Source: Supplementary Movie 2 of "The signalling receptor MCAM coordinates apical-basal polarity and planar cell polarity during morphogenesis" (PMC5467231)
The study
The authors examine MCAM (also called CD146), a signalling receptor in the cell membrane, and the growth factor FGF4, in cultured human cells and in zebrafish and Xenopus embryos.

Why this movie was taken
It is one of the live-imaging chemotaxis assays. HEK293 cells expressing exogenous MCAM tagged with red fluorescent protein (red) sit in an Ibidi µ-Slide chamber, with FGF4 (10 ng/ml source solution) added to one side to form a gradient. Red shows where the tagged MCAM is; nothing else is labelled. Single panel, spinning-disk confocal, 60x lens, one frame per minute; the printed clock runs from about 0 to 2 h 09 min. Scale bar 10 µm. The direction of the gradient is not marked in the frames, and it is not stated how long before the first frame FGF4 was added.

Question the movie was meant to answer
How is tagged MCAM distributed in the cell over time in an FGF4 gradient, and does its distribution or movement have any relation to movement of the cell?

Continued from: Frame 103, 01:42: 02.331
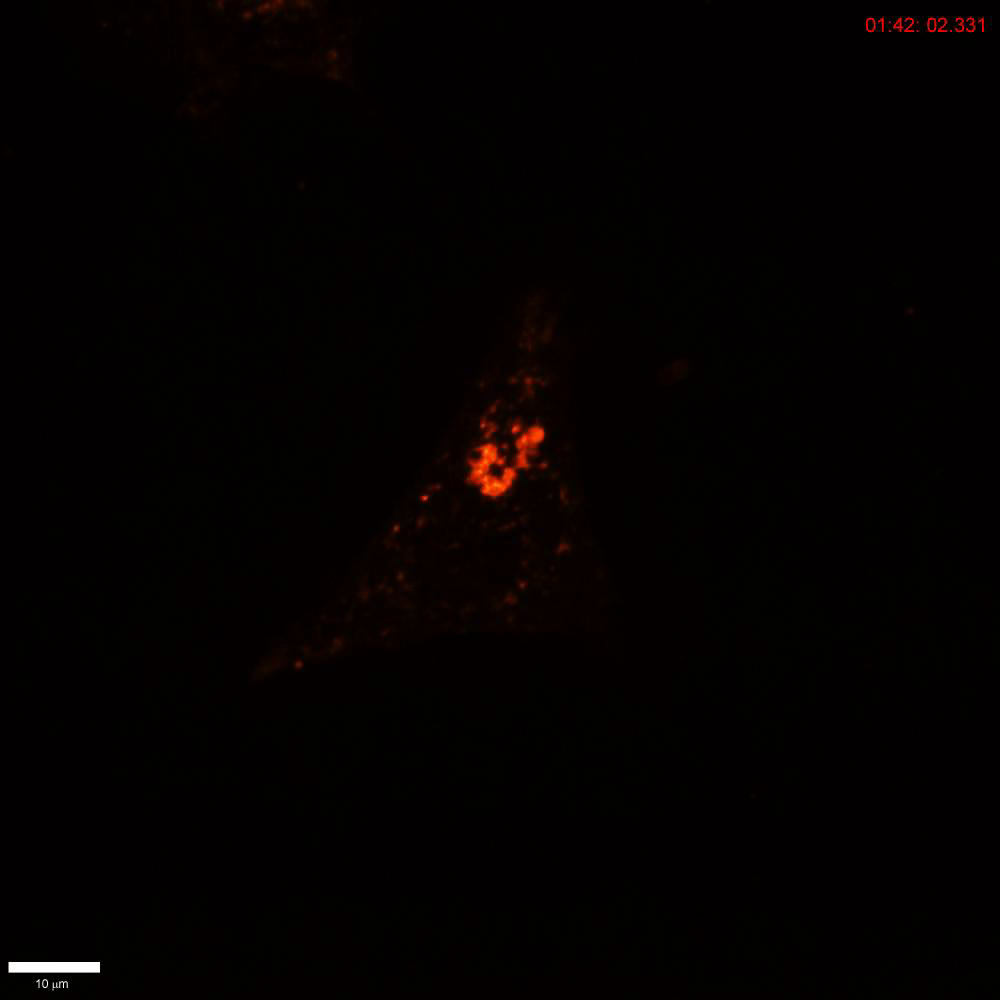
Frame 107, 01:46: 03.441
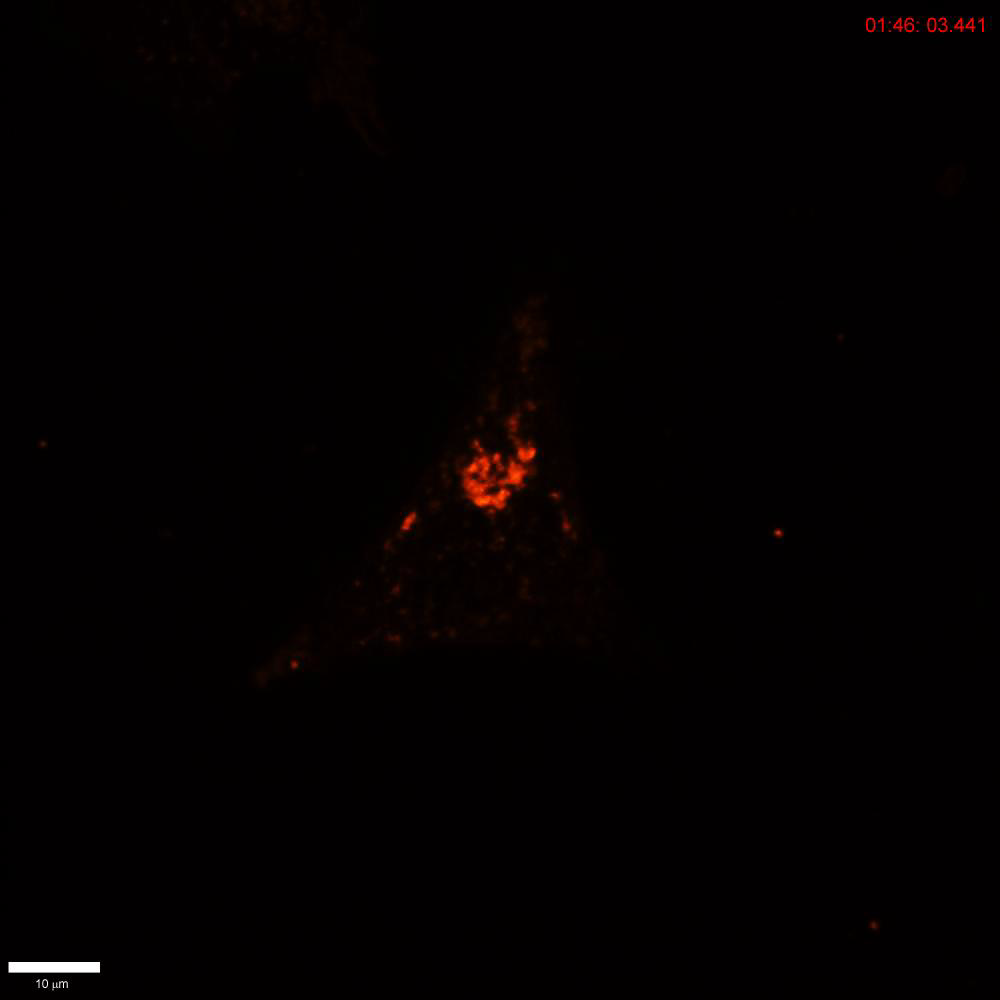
The cell keeps its MCAM pool as a flexible cluster of membrane bodies. Within a minute the ring opens into a horseshoe, breaks into granules, closes again by 105 minutes, then packs into a dense, gap-filled cluster. Such rapid reopening supports bodies repeatedly tethering and separating around a shared centre more than one fixed organelle. The large compartment slips about 2 µm toward the pool, turning ring-like, then solid, then cup-shaped, perhaps as different slices of a tumbling endosome cross the focal plane. The pool edges another 1-1.5 µm toward the presumed nucleus.

On the long flank, carriers condense into one bright, elongated body, while a short file forms on the opposite flank, so traffic past the nucleus is not one-sided. Both ends and the faint third corner hold, without migration.

The neighbour appears to re-extend a faint, MCAM-poor margin roughly 8-10 µm toward this cell after 104 minutes, and its bright edge spot is gone. Its retraction therefore probably did not become a lasting rear, although focus could contribute.

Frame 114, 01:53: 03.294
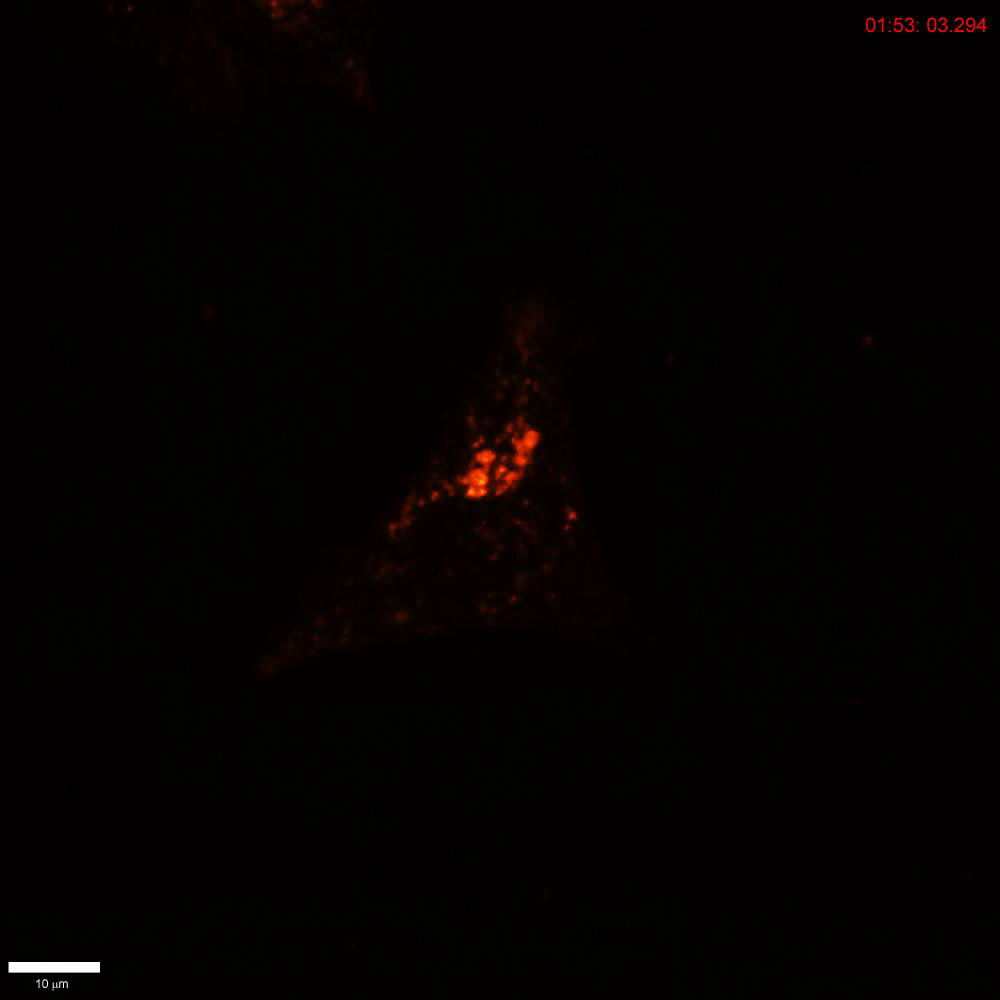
The cell is opening its MCAM pool out of a round cluster and sending carriers away along several routes. The pool loosens within two minutes, then draws out into a band of coarse bodies split by a dark cleft, with its long axis toward the tapered tip. The pool as a whole backs off by about 1 µm and the large compartment moves 1.5-2 µm toward that tip, so the recent inward shift was reversible. The concave edge on the respread side also stops advancing and recedes by about 1 µm, so pool and margin have turned back together; opposing motors within a body that is itself being pulled back could both contribute.

On the long flank, the single bright body breaks into a beaded file curving from the pool around the presumed nucleus, so it was probably a temporary vesicle cluster. Another file forms toward the tapered tip by about 111 minutes, then scatters into fine puncta. More puncta also appear over the nuclear region, perhaps carriers above or below the nucleus entering focus.

Both ends hold within about 1 µm, and the faint third corner keeps its place. The neighbour's margin draws back a few micrometres as its puncta brighten, so its re-extension was not sustained, although focus could contribute.

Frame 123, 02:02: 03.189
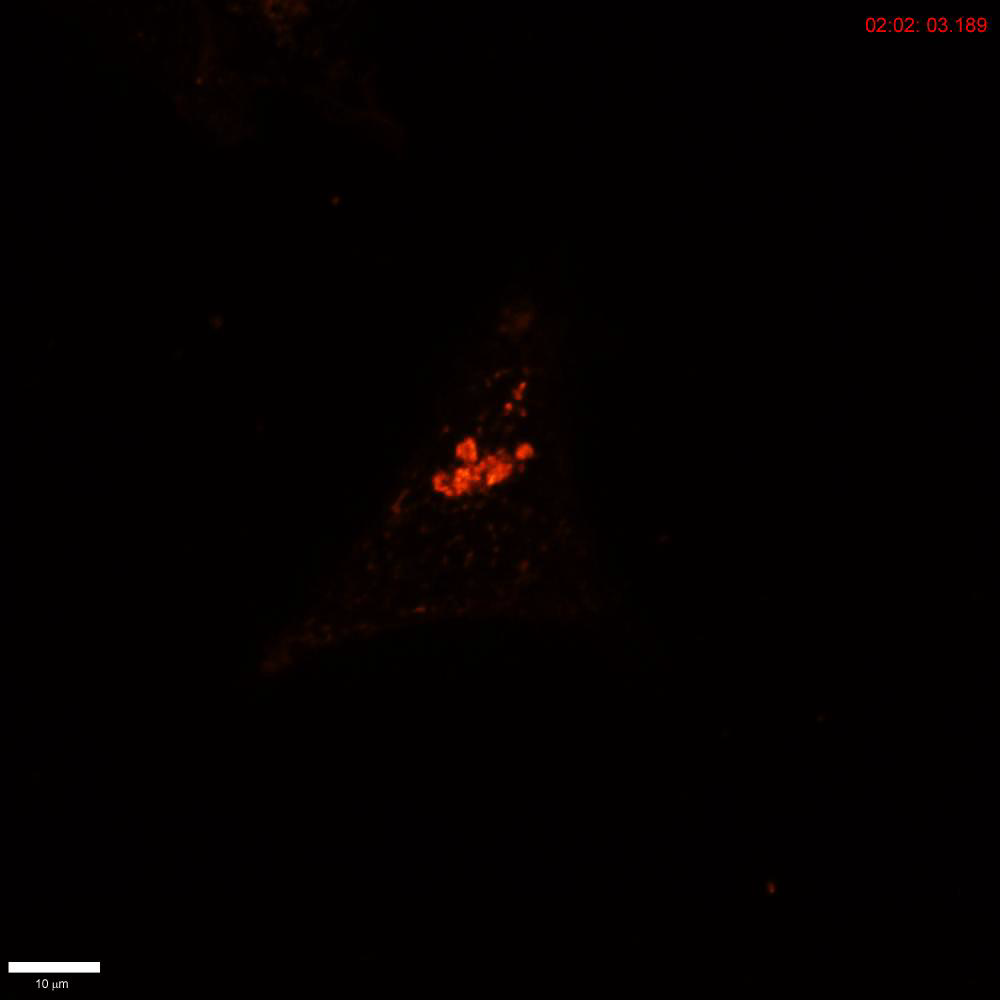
The cell turns its MCAM pool crosswise while both end anchors hold. The band that pointed toward the tapered tip first thickens into a packed mass of granules by about 119 minutes. It then flattens into a row of coarse bodies across the cell, its end toward the long flank gaining roughly 3 µm. The large compartment stays at the opposite end, slipping inward by only 1-1.5 µm, so this looks more like rearrangement around a shared centre than transport of the whole pool.

Exchange continues in two places. On the long flank, a clump becomes a streak about 4 µm long, splits, briefly links to the pool as beads, then thins to a short thread, as expected of tubular endosomes or vesicles sharing a track. Toward the tapered tip, puncta keep regrouping and end as a small cluster short of it, possibly outbound cargo, while the tip does not advance.

A faint, MCAM-poor lobe bulges from the flank beside the tapered tip at about 116-118 minutes and then subsides, another exploratory protrusion that gains no ground. The concave edge eases back by about 1 µm as the third corner stays put. The neighbour's faint margin appears to re-extend a few micrometres late.

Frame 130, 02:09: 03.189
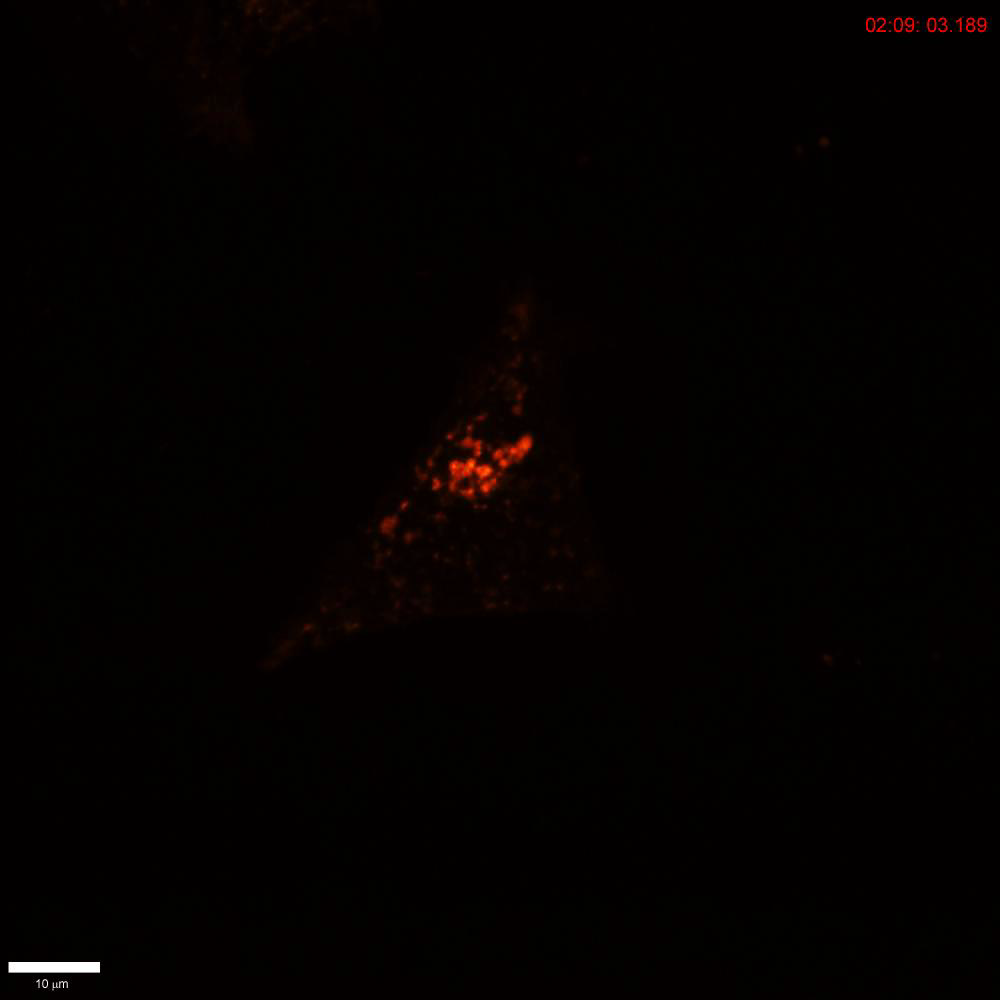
The cell breaks its crosswise MCAM pool into many smaller bodies and sends more carriers along the long flank. Dark gaps open after about 126 minutes, and the rounded body on the tapered-tip side splits into puncta in the last minutes, probably vesicle clusters untethering. The large compartment stretches into an arm that joins the pool, while flank carriers lengthen into a beaded file, then end partly gathered in a roughly 2 µm clump about 7-8 µm away. Puncta also line the route to the tapered tip, which narrows without advancing more than about 1 µm. Both ends and the faint third corner hold; the neighbour's margin narrows into a lobe facing this cell.

Across two hours, this cell kept roughly three-fifths of its detectable MCAM on the tapered-tip side of the presumed nucleus, while it collapsed away from one corner and respread there without migrating. Over those changes the pool moved to and fro with the concave margin, usually a few minutes behind it, as expected of organelles carried with or recentred in the cell body rather than a receptor store driving the edge. One cell in an unmarked gradient cannot show whether FGF4 set that asymmetry, and fainter surface MCAM may be missed.

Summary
This HEK293 cell kept roughly three-fifths of its detectable MCAM on the tapered-tip side of the presumed nucleus, much of it in a mobile internal pool, probably endosomal, lysosomal and/or Golgi membrane. Carriers moved around the nucleus and toward the tip, probably by motors on microtubules, though neither was labelled. At 00:00 the cell was anchored at three corners. Its edges drew inward over the first half hour, and between 36 and 41 minutes one thin corner released and recoiled 12-13 µm, probably through adhesion failure under actomyosin tension. A faint MCAM-bearing strand and remnant stayed at the old anchor. The released side drew in until about an hour. From 75 minutes an MCAM-poor arm grew back toward the remnant, and the cell filled in behind it until about 106 minutes, its concave edge regaining roughly 12 µm before easing back 2-3 µm.

Meanwhile the pool became more concentrated: a 6 µm radius around its brightest point held about 38% of the signal before the collapse and 48-49% after it. One compartment about 2 µm across ran toward the tip at 56-58 minutes, returned, and ran out again after 72. The pool formed a ring by 98 minutes, reopened repeatedly, and ended as a loose cluster at 02:09. There was no sustained migration.

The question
Partly. The distribution is clear: at 00:00, 00:41, 01:08, 01:38 and 02:09, tagged MCAM is mainly internal and weighted to the tapered-tip side, while its arrangement changes every few minutes. There is a relation to shape change. The pool shifted about 5-6 µm toward the tip as the opposite side collapsed, and 6-7 µm back as that side respread; its movement matched that of the concave edge best when set 2-4 minutes later. The pool therefore appears to follow the cell body, with no sign that it drives the edge. MCAM did not mark the moving edges: the corner cluster predated release and dispersed by 46 minutes, the regrowing arm was MCAM-poor, and compartment runs brought no clear tip advance. Whether MCAM marks a front or rear during migration remains untested, because the cell did not migrate. The unmarked gradient, unknown FGF4 timing, absent control and weak surface signal prevent attributing the asymmetry to FGF4. In the companion movie, endogenous MCAM labels the outline and both cell ends as well as internal bodies, so the internal bias here may partly reflect expression or the tag.

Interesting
First, the large MCAM compartment reversed direction repeatedly between 56 and 83 minutes. Competing kinesin and dynein could hold it near the pool. The reversals are clear, but its identity is uncertain because it merged briefly with the pool, and RFP can outlast its receptor in lysosomes (PMC3931630). Faster three-dimensional imaging with Rab5, Rab7, Rab11 and LAMP1 markers, plus motor inhibition, would test this.

Second, the pool trailed the margin by a few minutes in both collapse and respreading. The nucleus, centrosome and pool may be recentred together by microtubules and actomyosin as the outline changes. The correlation is strong in this cell, but it rests on one collapse and one recovery. Nuclear and centrosome markers, with dynein inhibition during forced respreading, would test it.

Third, the cell regrew its corner toward the remnant it had left about 35 minutes earlier. Retraction fibres or residual matrix adhesions may guide regrowth. The remnant's position and the arm's course are visible though faint; guidance is a guess. Membrane and paxillin labels, with laser cutting of fibres after retraction, would test it.

